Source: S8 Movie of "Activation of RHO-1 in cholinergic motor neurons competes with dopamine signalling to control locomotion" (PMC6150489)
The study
The authors express a constitutively active form of the small GTPase RHO-1 (G14V, from the unc-17 promoter, in cholinergic neurons; called nRHO-1*) in C. elegans, combine it with mutations in dopamine pathway genes, and measure how the worms move and how much their bodies bend.

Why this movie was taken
It is the representative recording of nRHO-1*;dat-1(ok157);dop-1(vs101) animals. They carry active RHO-1, a mutation in the dopamine re-uptake transporter DAT-1 and a mutation in the dopamine receptor DOP-1. It belongs to a set in which each of four dopamine receptor mutations was added to nRHO-1*;dat-1. Single panel, transmitted light, no fluorescent reporter shown. For curvature measurements, 1-day-old adults were followed singly for 5 min by Worm Tracker 2.0.4 on plates with OP50 bacteria; this clip probably comes from such a recording, so the view may shift. No clock or scale bar; frame interval not stated.

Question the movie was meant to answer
How does an animal of this genotype move, and how strongly does its body bend?

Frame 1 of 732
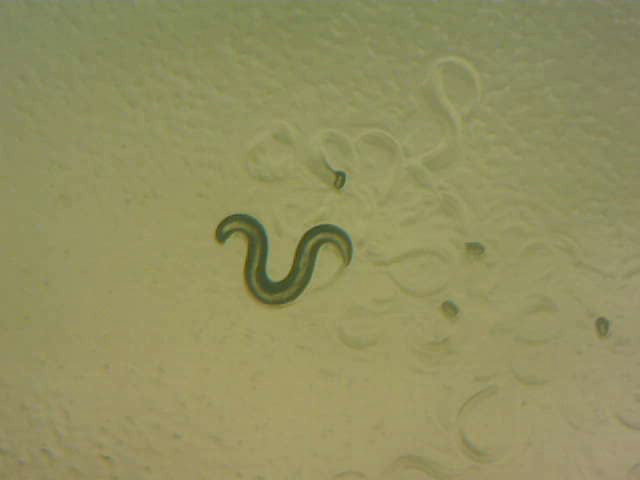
This adult crawls by passing dorsoventral bends along its body. Cholinergic motor neurons contract muscle on one side while GABAergic neurons relax the other, and the worm lies on its side, so the bends appear in the plane of the agar. From other work, active RHO-1 in cholinergic neurons raises acetylcholine release and makes worms loopy (PMC3046162), partly by inhibiting the diacylglycerol kinase DGK-1, so diacylglycerol can recruit UNC-13 to release sites; its loopy posture also depends on the NCA cation channels (PMC5638609). Dopamine from the CEP, ADE and PDE neurons tunes motor output: D1-like DOP-1 generally enhances locomotion and D2-like DOP-3 inhibits it (PMC3357403). Without DAT-1 re-uptake, dopamine should linger outside synapses. In the authors' companion recordings, an nRHO-1* worm coils but an nRHO-1*;dat-1 worm bends much less. Removing DOP-1 as well asks whether that receptor carries this restraint.

Now the body holds three alternating bends, the middle one a deep U, so opposing muscles are strongly contracted in turn along its length. The finely tapered end is probably the tail, resting on a fresh groove, with the blunt head curled toward unmarked lawn. Rounded grooves nearby suggest deep bending and looping earlier, though other worms could have made some. The dark ovals are probably laid eggs. One posture cannot show speed or direction, nor which mutation sets the bend depth.

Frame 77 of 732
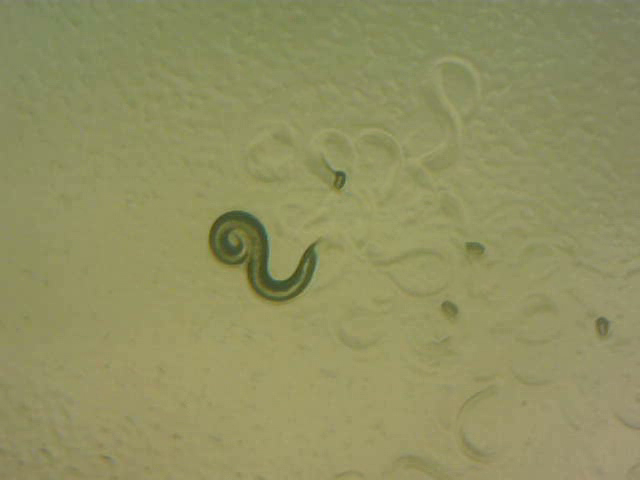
The worm crawls slowly forward, but its head steers into its own body instead of starting the next bend. The tapered tail slips along its groove while the blunt end leads, which supports the earlier head and tail assignment. The middle bend stays almost fixed on the agar as the body slides through it, so the contraction pattern passes tailward along the muscles. In other work, B-type cholinergic motor neurons sense the bend ahead of them and copy it.

The anterior end never swings to the opposite side. Its hook closes to a loop about halfway through this interval, then winds inward into a spiral against the body. Muscle on one side therefore stays contracted, probably because overactive cholinergic head and neck neurons delay the switch to the other side. A deep turn of the omega type could look similar, and whether this is ventral is unclear. No such spiral appears in the sampled companion recording of an nRHO-1*;dat-1 worm that still has DOP-1, so the coil is a first hint that DOP-1 is needed for dopamine to restrain bending, from one animal of each genotype.

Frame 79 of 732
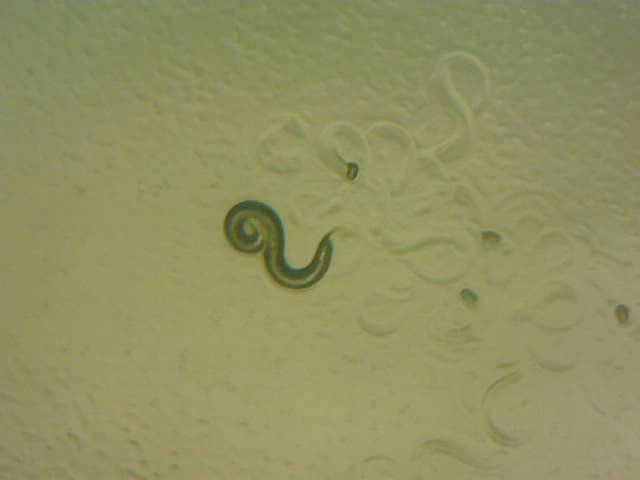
The worm keeps its coil, with no measurable crawling or change of bend. Its head, middle bend and tail tip shift together with the eggs and old grooves, so the apparent movement is the tracker repositioning the view, and the slight skew this causes should not be read as a change in curvature. The muscles on the inner side of the head coil and on the opposite side at the middle bend presumably stay contracted, since both curves persist.

Two frames are too few to separate a true pause from slow crawling, so this neither strengthens nor weakens the idea that overactive cholinergic neurons delay the switch to the other side. That would need the coil to last much longer than a normal deep turn.

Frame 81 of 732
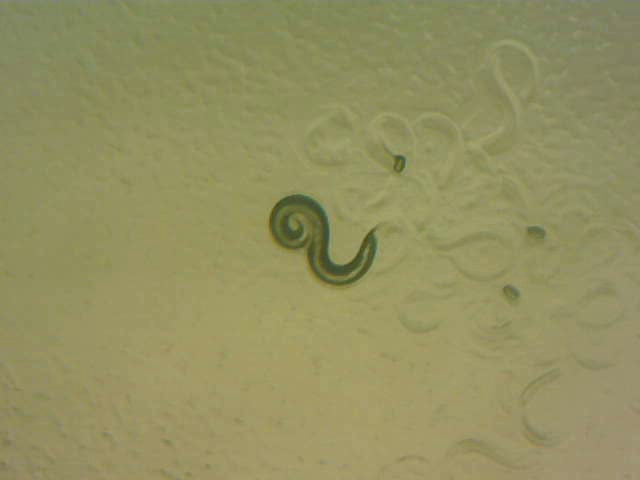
The worm still holds the same posture, with the head wound into its spiral and the opposite bend behind it. Relative to the eggs and old grooves, neither the coil, the middle bend nor the tail tip has clearly moved, so the shift is again the tracker following the animal. The tail has not visibly slipped further along its groove, so the bending wave made no measurable progress over these few frames.

Body-wall muscle probably stays contracted on the inner side of both curves, and the head motor circuit has not yet switched sides. Such persistence would fit strong cholinergic drive, but a normal worm in a deep turn could also look unchanged over so short a time. What will be informative is how the coil ends: by the head sliding out forward, by a reversal, or by prolonged holding.

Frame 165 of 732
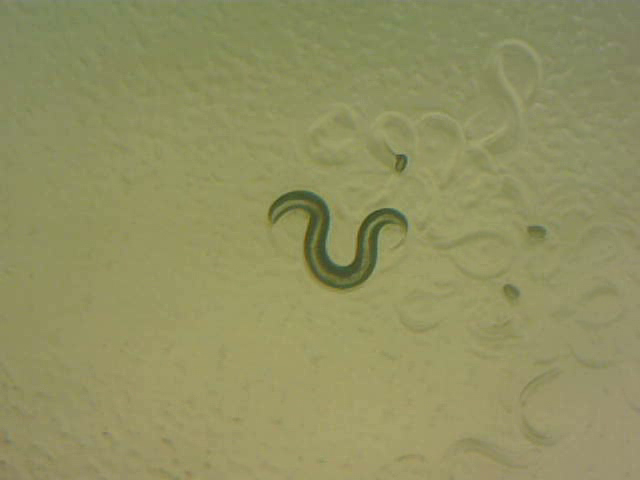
The worm ends its coil by reversing, unwinding the head backward out of the spiral instead of steering it to the other side. It first holds the coil for about half the interval, with the tail tip drawing in only slightly. Then the tail pushes back out toward its earlier groove and hooks into a new bend, while the spiral opens into a ring, a hook and finally a shallow arc. The middle bend stays nearly fixed on the agar as the body slides back through it, so contraction now passes from tail to head.

In other work, backward crawling is driven by A-type cholinergic motor neurons under AVA, AVD and AVE interneurons. Head contact with its own body may have triggered the switch, but that is a guess. A typical omega turn follows a reversal and exits forward, so this sequence fits one poorly. The long hold is compatible with excess cholinergic drive, though the backward motor programme clearly works.

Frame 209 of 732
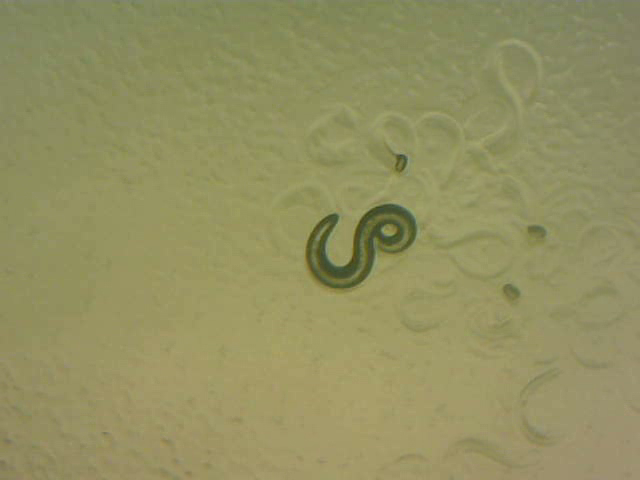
The worm keeps reversing, and now its tail winds up much as its head did earlier. The head slides back out of its arc, leaving that arc as a fresh groove, and ends inside the middle bend, which stays fixed on the agar. The contraction pattern is thus still passing tail to head, so the A-type backward programme probably stays engaged throughout, at a fairly steady pace.

The leading tail does not begin an opposite bend. It curls further the same way, at first retracing the groove it had left going forward, meets the body a little past the middle of the interval and closes a tight loop. Muscle there probably stays contracted on one side, the same side as the head's earlier arc. Both ends of the body therefore bend deeply in this animal, in both directions of travel, so the fault is not confined to head steering. This would fit excess acetylcholine release along the nerve cord, although guidance by the old groove cannot be excluded until the tail touches the body. Whether this side is ventral remains unclear.

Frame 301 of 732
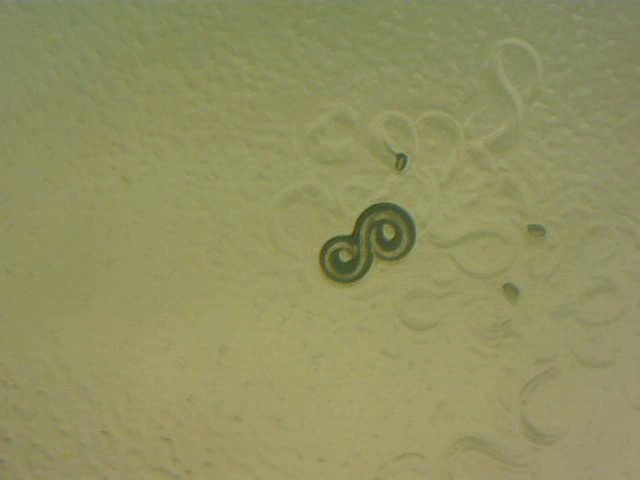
The worm's reversal runs down into a double coil, with head and tail wound in opposite directions and almost no travel. Early in the interval the head leaves the path it was backing along, sweeps inward and meets its own body. It then winds on slowly as the middle bend tightens around it. The tail also tucks further inside its loop, so some backward sliding probably continued before the body nearly stalled.

The head now coils toward the side opposite its first spiral. One of those sides must be ventral and the other dorsal, so deep bending is not limited to a ventral, omega-like turn, and the head circuit can switch sides. What seems to fail is ending each bend: muscle at both ends probably stays contracted, as expected if cholinergic drive outweighs GABAergic relaxation. Self-contact may also block movement mechanically. Coils this tight appear in the companion recording of an nRHO-1* worm but not in the sampled one of an nRHO-1*;dat-1 worm, so this posture looks like active RHO-1 with dopamine's restraint removed. That reading rests on one animal of each genotype.

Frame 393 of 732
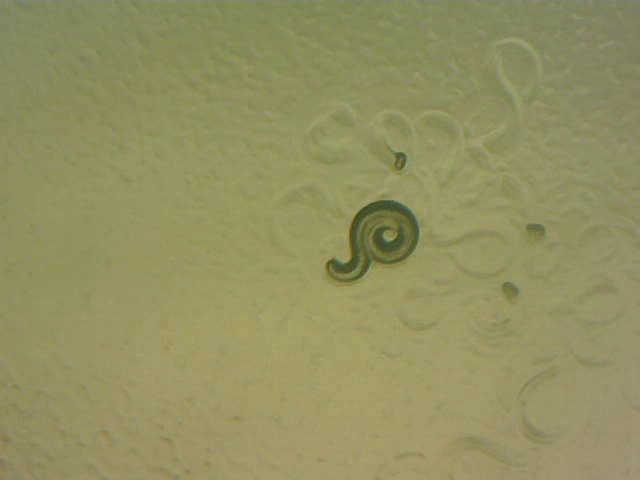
The worm resumes its reversal, so the double coil was only a temporary stall. The head backs out of its coil first, passing from a closed loop to an open hook and then a short, shallower one, with the slide slowing late on. Its blunt tip supports the head assignment. The bend it leaves barely shifts on the agar, while the body is drawn into the tail spiral, which gains turns.

Body segments therefore contract on one side in the head bend, then on the other as they pass into the tail coil. Mid-body cholinergic and GABAergic neurons can still swap sides, and the A-type backward programme probably drives this. The clearer fault is at the leading end: the tail, as the head did going forward, keeps deepening one bend instead of starting its opposite. This refines the earlier view that ending each bend fails. Self-contact did not lock the head, but friction within the tail spiral may explain the slowing. Excess acetylcholine release remains a plausible but unmeasured cause.

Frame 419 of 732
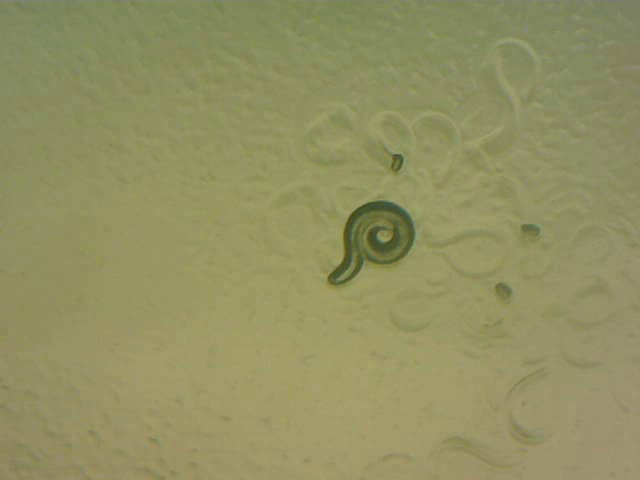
The worm keeps backing slowly into its tail spiral, and its last head bend is now almost used up. The head passes steadily from a short hook to a nearly straight stub, its tip withdrawing roughly along the bend it had occupied. Less of the body remains outside the spiral, so some backward sliding is likely, although the tail tip's movement inside is hard to resolve. The A-type backward programme probably remains active, but drag within the tightly packed coil may limit its speed.

The contraction on one side of the head has largely ended, and the head has not yet formed a clear opposite bend. Muscle there may have relaxed or been balanced by the other side, so strong cholinergic drive does not lock the head in one posture. Most of the body, however, now lies in bends of a single sign. This supports persistent deepening at the leading tail rather than a general failure to release bends, without showing what losing DOP-1 contributes.

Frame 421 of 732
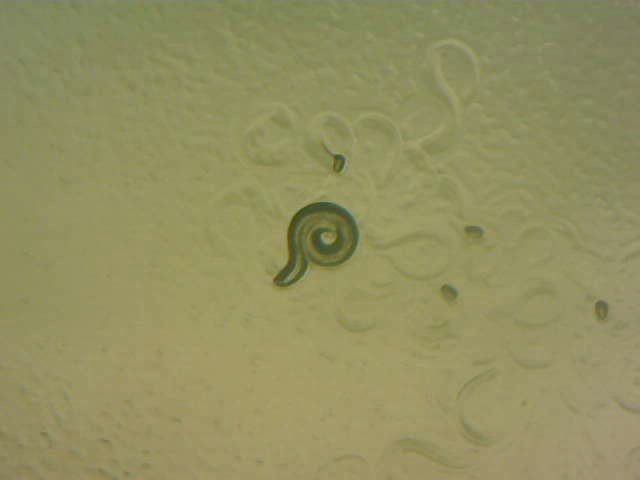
The worm holds its tail spiral and nearly straight head, with no measurable backward slide or new bend over these two frames. Head tip, coil and open centre all keep their positions relative to the eggs and old grooves, so the apparent displacement is the tracker re-centring on the animal.

Muscle on the inner side of the spiral presumably stays contracted, while the head still shows no clear opposite bend. The interval is too short to tell whether the A-type backward programme has paused or is only driving a very slow slide against drag in the packed coil. It therefore neither supports nor weakens the idea that excess cholinergic drive keeps deepening the leading tail bend. How the worm leaves the spiral will be more informative: by crawling forward out of it, or by winding in further.

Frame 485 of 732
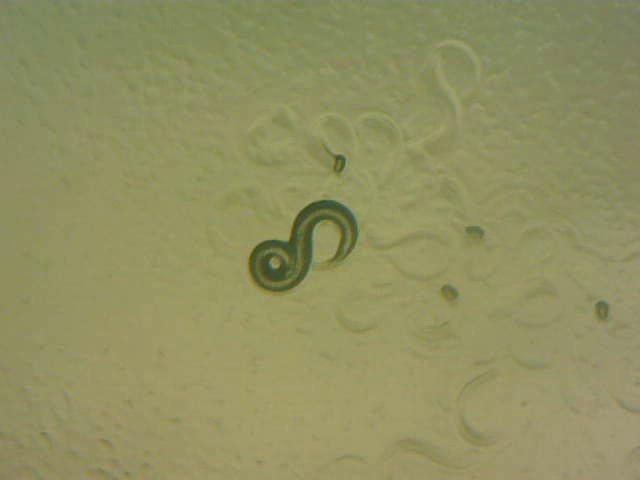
The worm leaves its tail spiral by switching from reversal to forward crawling. After a slow start, the head pushes out and hooks, then closes against the body during a faster middle phase before winding inward more slowly. Meanwhile the tail slides out through its spiral, leaving an open arc, while the large bend stays nearly fixed on the agar. The contraction pattern again passes head to tail, presumably under B-type cholinergic neurons and command interneurons such as AVB and PVC.

The head re-enters roughly the bend it had just backed out of, opposite in sign to the tail coil, so the old groove may guide it. Mid-body muscles still alternate sides, and the packed spiral did not trap the animal. The deepening coil has moved from tail to head along with the direction of travel, supporting a leading-end fault. Excess acetylcholine release could keep that bend contracted, though nothing here measures it. The result is back-and-forth shuttling with little net travel, whereas the nRHO-1*;dat-1 worm in the companion recording, which keeps DOP-1, moves on to fresh lawn.

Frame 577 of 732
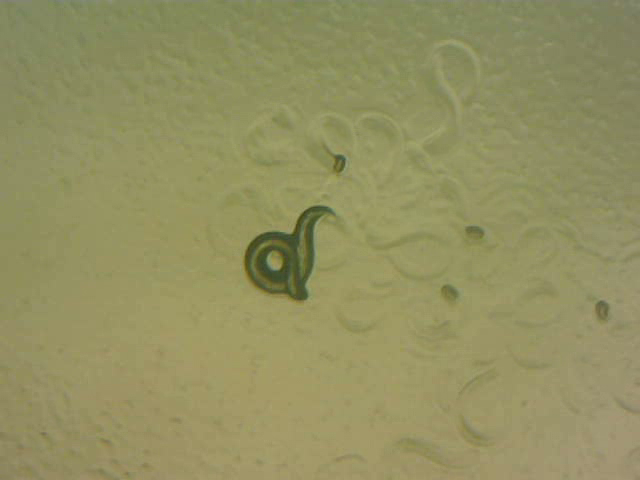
The worm keeps crawling forward and, for the first time here, its head leaves a coil by going forward rather than by reversing. The tail slips forward along its arc, quickly at first and then more slowly, leaving a groove as the body feeds into the coil. The head slides along the inside of the loop, and about two-thirds through the interval its tip pushes across the body wall, then projects beyond it as a blunt stub. The coil's centre widens as it does so. The contraction wave therefore still runs head to tail, presumably driven by B-type cholinergic neurons.

The projecting head is straighter than the coil, so muscle on its inner side has probably relaxed, although no clear opposite bend has formed yet. Sliding over or under its own body could also have carried it out mechanically. This limits the leading-end fault: the deep bend is prolonged, not permanent. Forward travel remains small while most of the body stays strongly curved. Excess acetylcholine release, or NCA-driven excitation of the motor circuit, could hold the bends, and the movie does not separate them.

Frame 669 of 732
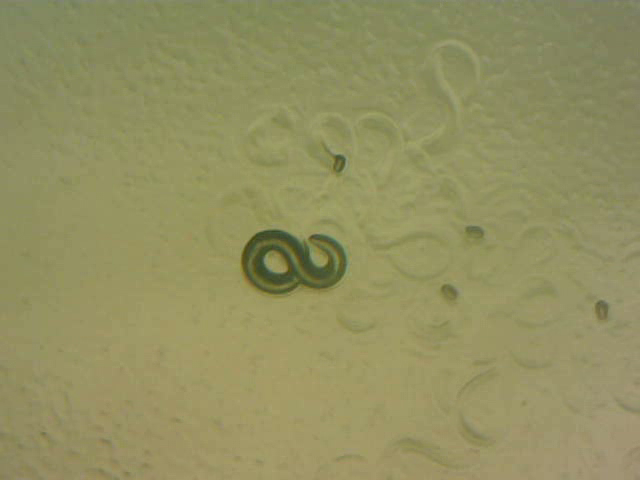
The worm completes a switch of bend side at its leading end: after crossing its own body, the head curves opposite to the coil it has just left. The projecting head swings outward, becomes a hook and then a deep U at a fairly steady pace, while the tail withdraws along its groove almost to the body crossing. The coil stays nearly fixed on the agar as the body feeds through it, so contraction still passes head to tail.

Head muscle on the formerly relaxed side has now probably contracted. Cholinergic head motor neurons such as SMD and RMD drive such switches in other work, so passive sliding over the body is no longer a sufficient explanation. The head can therefore start an opposite bend when crawling forward, but late and after a full loop. The new bend also deepens until its tip curls back toward the body, leaving a figure-eight posture with little net travel. Extreme bending on both sides fits strong cholinergic output that dopamine no longer restrains once DOP-1 is lost, although release was not measured.

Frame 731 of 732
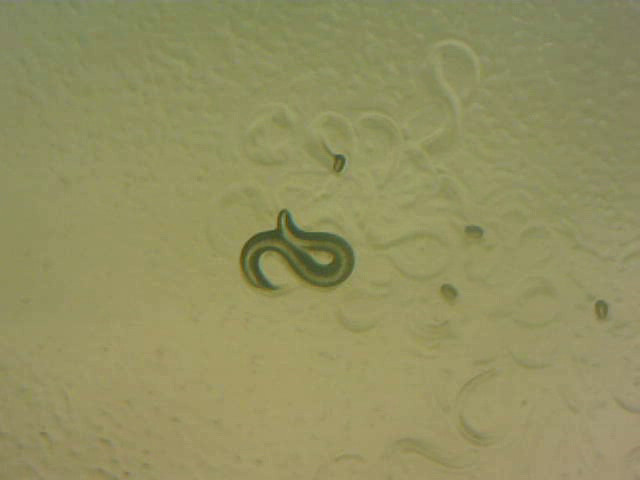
The worm keeps crawling forward and starts another opposite bend at its head, this time without crossing its own body. The head first closes the loop it was forming and slides along the body wall. Only late in the interval does it turn outward, by roughly a right angle, and stand off the body as a narrow, blunt tip. Meanwhile the tail slips steadily forward around its arc, opening the former coil, while both large bends stay nearly fixed on the agar. Contraction therefore still passes head to tail, as B-type motor neurons would drive.

Head motor neurons have thus probably switched muscle sides twice in succession, so alternation persists, but each switch comes only after nearly a full loop. Pressure against the body may have helped deflect the head. Across the clip, this animal bends extremely deeply on both sides and shuttles, ending about a tenth of a body length from its start. It resembles the companion nRHO-1* recording and not the nRHO-1*;dat-1 one, whose worm bends far less. Excess dopamine therefore seems to need DOP-1 to restrain bending, although one animal of each genotype cannot establish this.

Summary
The worm crawls by passing alternating dorsal and ventral muscle contractions along its body. Cholinergic motor neurons excite one side while GABAergic neurons relax the other, and active RHO-1 is known from other work to raise acetylcholine release (PMC3046162) and to act through NCA channels (PMC5638609). The clip has no clock, so times are frame numbers. The worm starts with three deep bends (frame 1), then crawls forward and winds its head into a spiral (by 77), which it holds before reversing out (81–165). While it backs up, its tail winds into a coil (165–209). The head then coils to the opposite side and progress nearly stalls (by 301). Reversal resumes and packs the body into the tail spiral (301–419). Forward crawling unwinds the tail while the head coils again (by 485). The head later crosses its own body (577), bends the other way (669) and begins another opposite bend (731). Bending waves thus travel in both directions, but side switches at the leading end come late.

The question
This movie clearly shows how this animal moves: it shuttles forward and backward, ending about a tenth of a body length from its start and never straying more than about a fifth. Its bends are extreme, with spirals at the head (81, 485), the tail (393) or both (301), on both sides of the body. The companion recordings give this meaning. The distance spanned by the body is typically 0.42 of body length here, 0.44 in nRHO-1*, 0.71 in nRHO-1*;dat-1 and 0.88 in wild type. So losing DAT-1 largely straightens the nRHO-1* worm, and losing DOP-1 as well brings the coils back. Removing dopamine synthesis (*cat-2*) from nRHO-1*;dat-1 also brings back coils. Together these suggest that excess dopamine restrains RHO-1-driven bending through DOP-1. Each genotype is one representative animal, so curvature from many animals, and the other three receptor mutants, must confirm it. Acetylcholine release and dopamine were not measured.

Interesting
The direction is unexpected. DOP-1 usually enhances locomotion and opposes DOP-3 in controlling acetylcholine release from motor neurons (PMC3357403), and dopamine dampens NCA channels through DOP-3 (PMC5638609), yet here losing DOP-1 goes with more bending. DOP-1 might act in other cells, such as DVA, where it regulates NLP-12 release (PMC4148232), but that peptide deepens bends, so this is a weak guess. Restoring DOP-1 in single cell types would test where it acts.

The coil tends to form at whichever end leads: the head going forward (77, 485), the tail in reverse (209, 393). The frame-301 head coil is an exception. Wave propagation may work while the leading end switches sides late. I am moderately sure, from one animal. Curvature maps or calcium imaging of head and tail motor neurons could test it.

The head coils to both sides, so these are not simply ventral omega turns. I am fairly sure of the two sides, but not which is ventral. Locating the vulva at higher magnification would settle this.

Self-contact precedes the first reversal (77–165) and the late outward head turn (731). Touch, including through mechanosensory dopamine neurons, might trigger these changes, or the body might simply deflect the head. I am unsure. Touch-defective mutants such as *mec-4* or *trp-4* in this background would help separate these.

